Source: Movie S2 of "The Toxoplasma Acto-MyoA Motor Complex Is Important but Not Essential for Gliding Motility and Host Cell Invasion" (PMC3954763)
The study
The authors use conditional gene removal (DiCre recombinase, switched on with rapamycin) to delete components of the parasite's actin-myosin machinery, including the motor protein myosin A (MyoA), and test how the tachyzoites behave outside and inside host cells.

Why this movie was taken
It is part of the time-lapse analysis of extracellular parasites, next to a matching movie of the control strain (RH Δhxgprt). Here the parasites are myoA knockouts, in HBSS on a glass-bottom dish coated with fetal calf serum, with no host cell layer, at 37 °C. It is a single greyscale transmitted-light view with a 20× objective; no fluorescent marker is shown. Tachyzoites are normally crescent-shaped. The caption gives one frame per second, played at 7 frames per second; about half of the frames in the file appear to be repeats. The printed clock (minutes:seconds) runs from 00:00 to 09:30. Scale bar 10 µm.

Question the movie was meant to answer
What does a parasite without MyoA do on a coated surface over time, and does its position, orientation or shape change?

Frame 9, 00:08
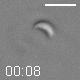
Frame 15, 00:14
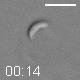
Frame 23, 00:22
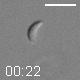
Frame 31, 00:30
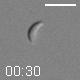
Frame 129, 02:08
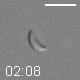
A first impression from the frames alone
Step size and speed do not grow with the length of the preceding stall. Seen: after about 5 s of near rest (00:05) the cell steps about 2 µm. It steps about 2 µm again after a pause of a second or so. After about 8 s (02:04) it steps almost 2 µm. After a stall of about five and a half minutes (08:12) it again steps only about 2 µm, at about 1 µm per second, and then decays to a creep. Inference: simple stick-slip, in which a motor keeps loading a stuck adhesion until it snaps, predicts larger or faster bursts after longer waits. The data fit better with a stall in which no tension accumulates (force off, or saturated early), followed by an event delivering a limited amount of displacement, about a quarter of a body length. One packet of newly secreted or newly coupled adhesin, or one short-lived actin assembly, could do that. This weakens the tension build-up idea in Note 2. Only about four steps come from one cell, and the nearly 5 µm run at 02:09 shows that step size is not strictly fixed.

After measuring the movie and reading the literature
One long stall, no extra-large burst
In one Toxoplasma parasite lacking its main gliding motor, the single burst of movement that followed more than five minutes of stillness was middling in size and speed, but the bursts were not all one size and five bursts from one cell cannot show whether waiting time matters or why.

The deciding tests are missing. There is one myoA-knockout cell, with five bursts and one long stall; no second such gliding movie; and no force, actin or calcium signal. What follows is a description of that one cell.

The parasite glides about one circle in nine and a half minutes, mostly in bursts separated by rest. After 332 s of near stillness it advances about 3.4 µm with a peak of 0.6 µm/s. That is third of five in both size and speed. The first reader's central point, that a very long stall was not followed by an exceptional burst, holds for this one event.

The claim of equal 2 µm steps does not hold. Bursts run from 1.4 to 7.2 µm. The apparent equality came from splitting continuous bursts at single slow frames. A fixed packet of adhesin or actin is therefore not supported.

Nor can one say that burst size is independent of waiting. I repeated the analysis with the drifting debris masked, across eight thresholds and two gap settings. With all events the correlation is negative. It leans on the opening burst, the largest and fastest, whose true wait is unknown because the movie starts during it. Without that burst, and counting a slow creep before 2:04 as waiting, the correlation becomes +0.6 with four events. Which sign appears depends on choices the movie cannot settle. A simulation also shows that five events would often miss a real relation.

Tension that rises and saturates within seconds, or adhesions that break at variable loads, would both give what is seen. Only the strictest version, with proportional loading for minutes and complete release, is disfavoured, and by one event.

Artefacts: image disturbances during the stalls did not release the cell. The neighbouring cell stayed still when the parasite restarted at 8:12, though a particle was touching the parasite by then. Orientation shifted by about six degrees during the long stall, so absolute rest is not proven.

Other strains also stop and go: control S1 and gap45 knockouts S6 and S7. Only S7 had enough bursts to test; it showed a weak negative trend at six of six thresholds, with five to nine bursts. That is a different mutant with a different shape.

The source paper already reports that these knockouts move a short way, stop for several minutes and start again, and plots speed per boost. A follow-up reports runs of about 7 µm. What remains is an unplotted pairing of wait and burst, searched for in titles and abstracts only. The authors' 20 thirty-minute tracks would settle it.

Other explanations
1. Stick-slip with tension saturating within seconds, about 0.2. For: bursts start abruptly and decay; a ceiling predicts a middling burst after 332 s. Against: several-fold size variation after similar waits. Not separable from the best explanation without force data.
2. Tension loading throughout the stall, about 0.1. For: rho +0.6 under one reasonable choice. Against: 332 s gives less than the roughly 104 s or 10-15 s burst, and nothing near proportional. A variable break point would rescue it. A simulation with a square-root law recovers rho of at least 0.9 in only 13-36% of five-event samples.
3. Fixed packet of displacement, under 0.05. Against: 1.4-7.2 µm across 5 bursts.
4. Rundown with time, about 0.05. For: first burst largest and fastest, last smallest. Against: the 8:12 burst exceeds the 2:32 burst.
5. Push by flow or debris at 8:12, under 0.1. Against: the cell continues in the same sense along its arc and the neighbouring cell stays put. Contact cannot be excluded because a particle touched the parasite from about frame 408.

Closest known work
Nearest: PMC3954763 (source, opened): same behaviour and movie, distance, stops and boost speed. Left as new: only the pairing of wait with burst size, in one cell.
PMC5242020 (opened): myoA KO runs about 7 µm at about 0.3 µm/s, per-boost speed; suggests actomyosin regulates attachment sites. No wait-size analysis in the passages read.
PMC9436145 (opened in part): Pcr2 KO sudden forward movement and long pauses; run length between pauses. Different gene; 3D gel for the run-length measure.
PMC6611640 (opened in part): myoA KO average gliding speed.
PMC12884444 and PMC12583564 (opened in part): sporozoite traction and adhesion-site dynamics.
PMC11631758, PMC4231161: not opened, search openings only.

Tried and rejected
My earlier statement that no setting gave a positive correlation is withdrawn: a check gives +0.6 under some choices. A check 'repeat 570' invalid (wrong intensity scale). Frames 402-412 'burst' is debris in the mask. S6 dropped: few bursts, and its clock repeats 01:00 at frames 61 and 71. S1 gives only two or three runs. S5 (myoA KO invasion) was opened but not measured, because host-cell entry is a different process; S3 and S4 not opened.

